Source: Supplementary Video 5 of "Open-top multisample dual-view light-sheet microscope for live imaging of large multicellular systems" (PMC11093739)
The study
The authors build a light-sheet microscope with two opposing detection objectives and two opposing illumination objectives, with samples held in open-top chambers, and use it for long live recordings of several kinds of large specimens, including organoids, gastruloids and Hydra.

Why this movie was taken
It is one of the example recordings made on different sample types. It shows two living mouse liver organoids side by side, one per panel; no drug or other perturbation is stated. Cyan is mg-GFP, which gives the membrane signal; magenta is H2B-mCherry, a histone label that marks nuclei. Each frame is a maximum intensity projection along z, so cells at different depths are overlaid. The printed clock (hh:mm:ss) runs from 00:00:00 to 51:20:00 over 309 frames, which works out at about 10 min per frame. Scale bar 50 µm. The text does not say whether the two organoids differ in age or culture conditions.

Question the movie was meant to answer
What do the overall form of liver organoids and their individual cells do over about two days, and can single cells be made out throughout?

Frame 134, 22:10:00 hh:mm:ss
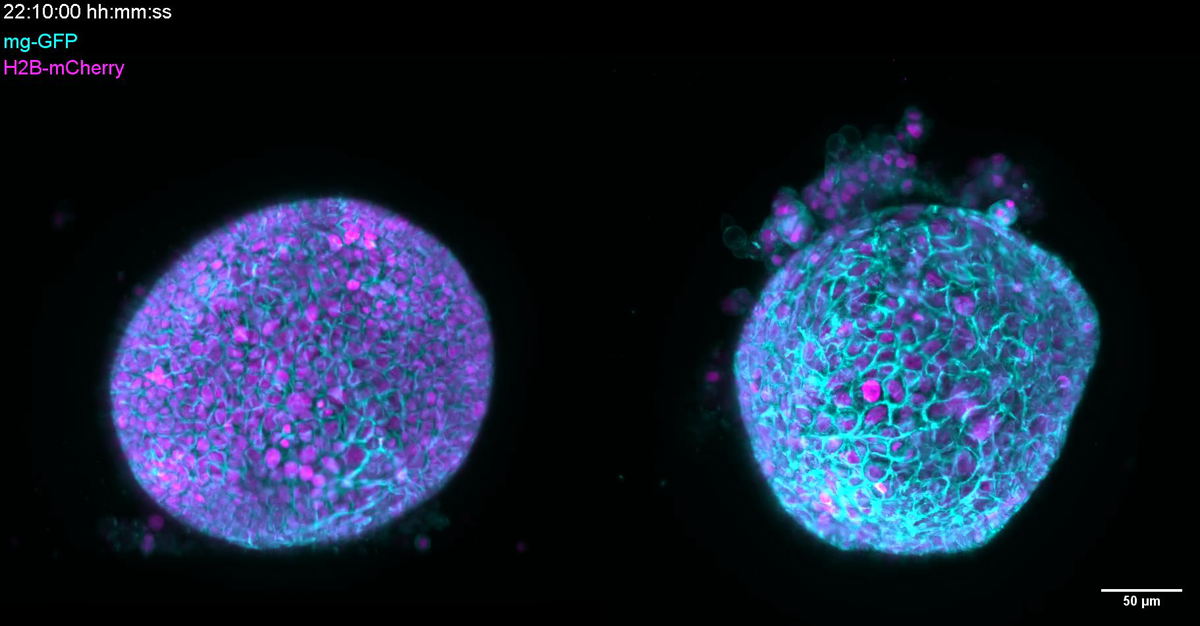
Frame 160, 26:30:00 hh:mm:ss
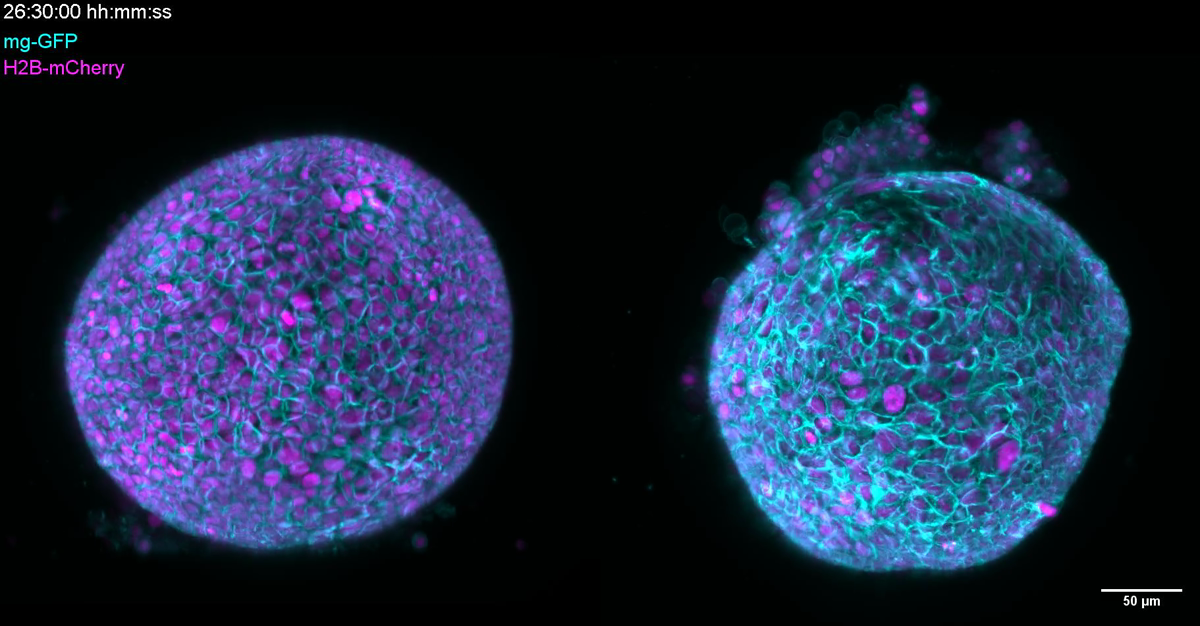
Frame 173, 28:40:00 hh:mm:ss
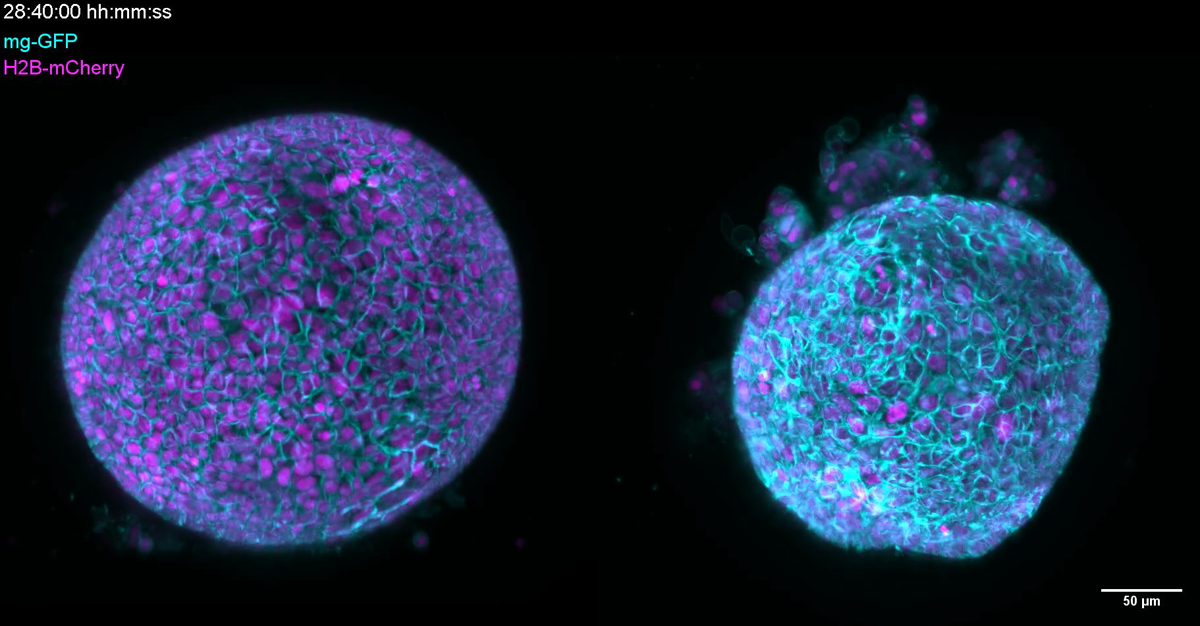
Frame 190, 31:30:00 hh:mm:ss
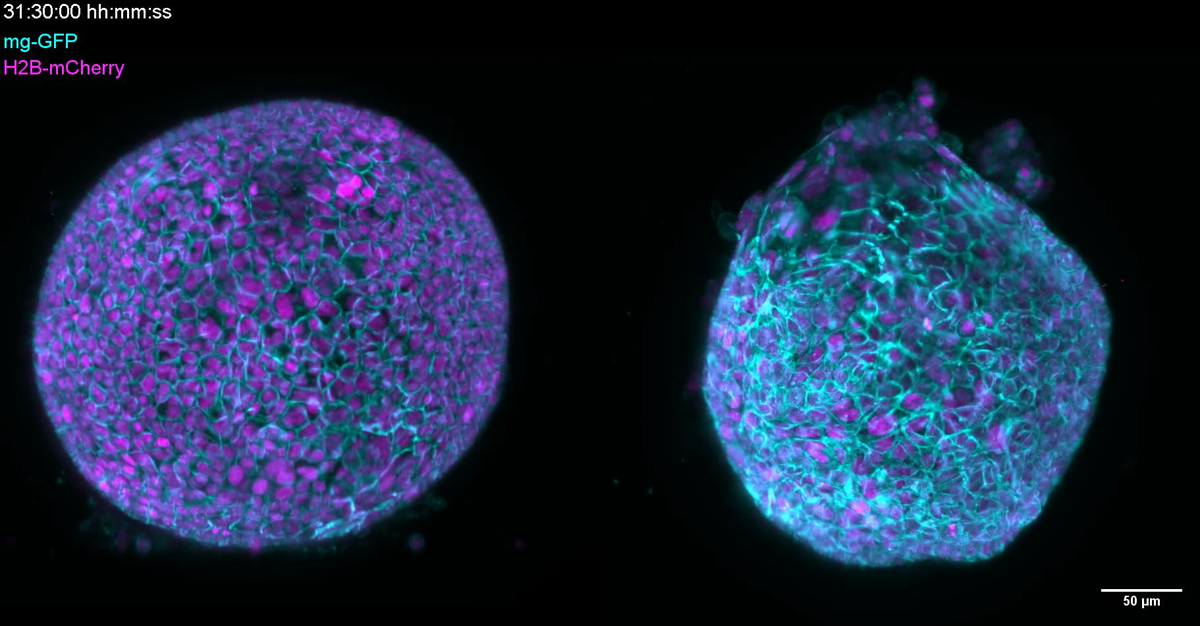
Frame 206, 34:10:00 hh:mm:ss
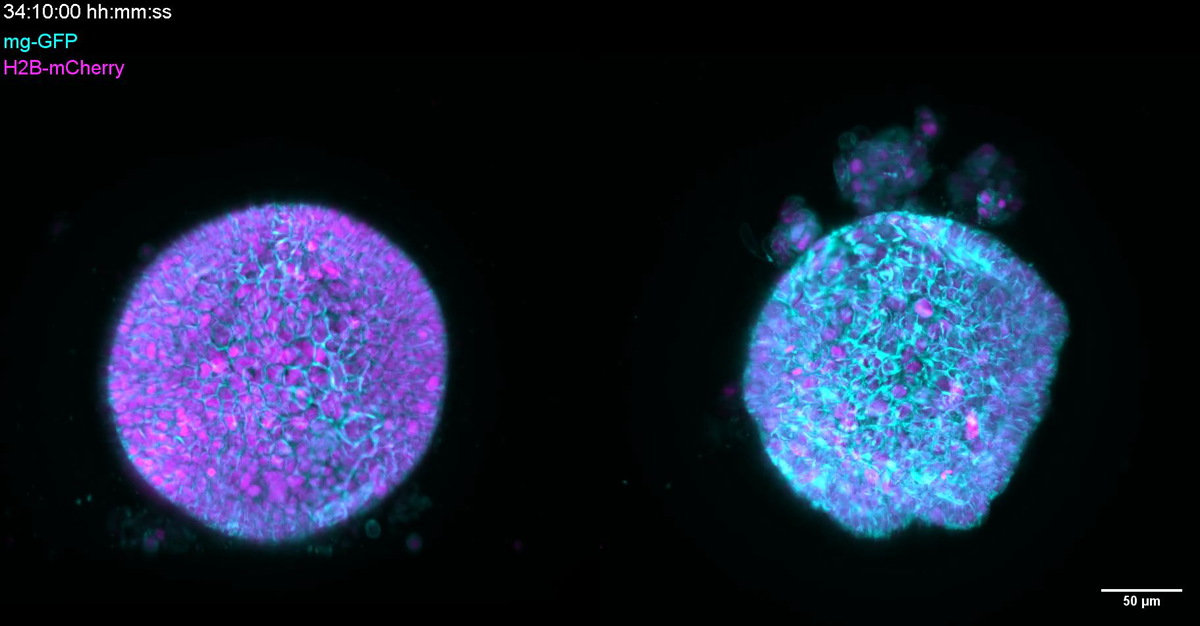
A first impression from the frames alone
One cyst stops its fill-and-vent cycle and settles at a submaximal size, while the other keeps cycling. Seen: the first organoid refilled well after its 20:40 vent. After the 31:50 collapse it widened only from about 206 to 217 µm in five hours, then held near 240 µm with no large vent for over 19 h. The second still refilled and vented at 49:20 to 51:20. Follows from this: back-pressure can explain slowing near 297 µm but hardly in a relaxed, crowded wall. Inference: the epithelium lost secretory drive, gained a slow permanent seep, or shifted to a stiffer columnar state, as in maturation. The smooth round outline argues against a slack, open wall. A spontaneous exit from cycling without any stated perturbation is not explained by the background.

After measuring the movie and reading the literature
One liver cyst stops refilling; its neighbour doesn't
In one recording of two mouse liver organoids, one that had swollen and burst eight times took on fluid four to five times more slowly after its last collapse and then stayed smaller than before, while the other went on swelling and bursting; why is not known.

The cause of this behaviour cannot be tested here: no tracer, inhibitor, pressure reading, wall thickness or replicate exists. What can be measured is size, in two liver cysts, and one of the two stopped its cycle.

Hollow liver organoids pump in fluid, stretch and vent. I outlined both cysts in all 309 frames. The first vented eight times by more than a tenth of its diameter, then not at all for 19.5 h. Its last two collapses both left it 211 µm wide. From there it filled at 7.6 µm/h after 20:40 but 1.7 µm/h after 31:50 (volume per wall area, assuming a sphere). At 200-220 µm all five earlier refills ran at 8.3-11.0. It then crept to 247 µm by about 46 h and ended at 241 µm, below the 294 µm of its last vent. The second cyst filled at 10.7-15.0 µm/h at 240-260 µm in 11 of 11 measurable refills and had twelve more drops. Debris, background and red signal show no splice or bleaching.

The first account needs correcting. Creep lasted until about 43 h, so the plateau is about 8 h long, not 19. And inflow was already falling in the refill before the last collapse: 2.9 against 7.1 at 260-280 µm. That comparison is one pair of refills, and the two do not differ at 220-240 µm.

Several measurements blur the story. The first cyst's gaps were already lengthening, and the last is cut off by the end of the movie, so a late vent is possible. The second cyst's inflow also dipped at 26-28 h before recovering, and its venting size fell late. Late bright fragments are no more numerous than bright spots earlier. Nuclear counts failed their own control.

Weaker secretion is my leading guess (about 45%), since inflow was low straight after a collapse and the creep was nearly steady. A lasting leak (about 30%) is a serious rival: a bright-edged patch persists at the lower right and looks thin late.

The source paper does not report this; Fig. 1k stops at 27:40, and the settings table says 31.3 h against 51.3 h on the clock. The nearest paper I opened, PMC7903752, describes the same swelling and collapse, with fewer oscillations in larger organoids, and degeneration of old cultures. What remains is one matched-size measurement in one cyst. Dextran retention and forskolin after the stop would decide between leak and secretion.

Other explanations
(1) Persistent leak, about 30%. For: a lower-right patch of large, bright-edged cells persists and looks thin by 302-309; slight shrinkage at the end. Against: round outline; slow growth for over 10 h at near-constant speed. No tracer; not excluded.

(2) Stiffer, thicker or columnar wall, about 15%. For: radial rim streaks after the collapse; rising summed mCherry. Against: collapse alone gives such streaks. Not measurable here: the nuclear count falls 2313 to 1597 across one collapse, so it failed its own control.

(3) Other or mixed, about 10%, including a change common to both cysts at 26-31 h: the second cyst's inflow dipped then too, but recovered. Whether they shared a well or light dose is not stated.

Light or medium damage could lie upstream of 1-3. Against: the second cyst keeps cycling, no bleaching, and spot counts are not above earlier levels. Untested.

Artefacts. Handling or restart near 31.3 h, under 10%: the settings table says 31.3 h while the clock runs to 51:20, and the second cyst vented at 31:20 and 31:40; against, no shift or background step, and inflow was already falling. Outline error, under 3% (every visible vent is detected); a non-spherical change in depth is not excluded.

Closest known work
Nearest: PMC7903752 (Hof et al. 2021; passages opened). Same: mouse pancreas and human cholangiocarcinoma organoids inflate, collapse to about the starting size and re-expand; larger ones oscillate less; the number of oscillations differs between organoids; cultures degenerate (shrinking, nuclear condensation) after about 100 h without new medium. Differs: fewer oscillations are explained by size and cell division with constant secretion per cell. Left as new: net inflow compared at matched size in a single cyst, falling 4-5 fold and ending venting within the recording. Early degeneration of the kind Hof describes could be the same thing.

PMC6773445 (passages opened): zebrafish ear; pressure restrains inflow, which is high when pressure is low. Differs: low inflow here follows directly on a collapse.

PMC12807866 (passages opened): leakier pancreatic organoid epithelium has lower lumen pressure, and opening junctions shrinks lumina. Supports the leak rival. Differs: imposed by toxin or found in branching organoids.

PMC8419000 (intestinal inflation-collapse; title seen in a reference list): not available, unread, and a serious gap.

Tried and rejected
Nuclear counts for crowding: rejected, since the apparent total falls by a third across one collapse. Bright-spot count as a death measure: rejected as evidence of a rise above baseline, since it was 8-30 before 31 h and depends on a fixed threshold. Debris-strip registration at 31:50: its one jump is attributed to the cyst edge inside the crop, because isolated debris is still. Repeated small vents after 31:50: none above about 1 µm between frames; faster vent-and-refill within 10 min would be missed. Salivary and colon cancer organoids as controls: 0 of 3 vented; the round salivary cyst slows but still grows, so it is no match for the plateau. Intestinal perturbation movie: 5 h, too short. Leak-model fit: not done.

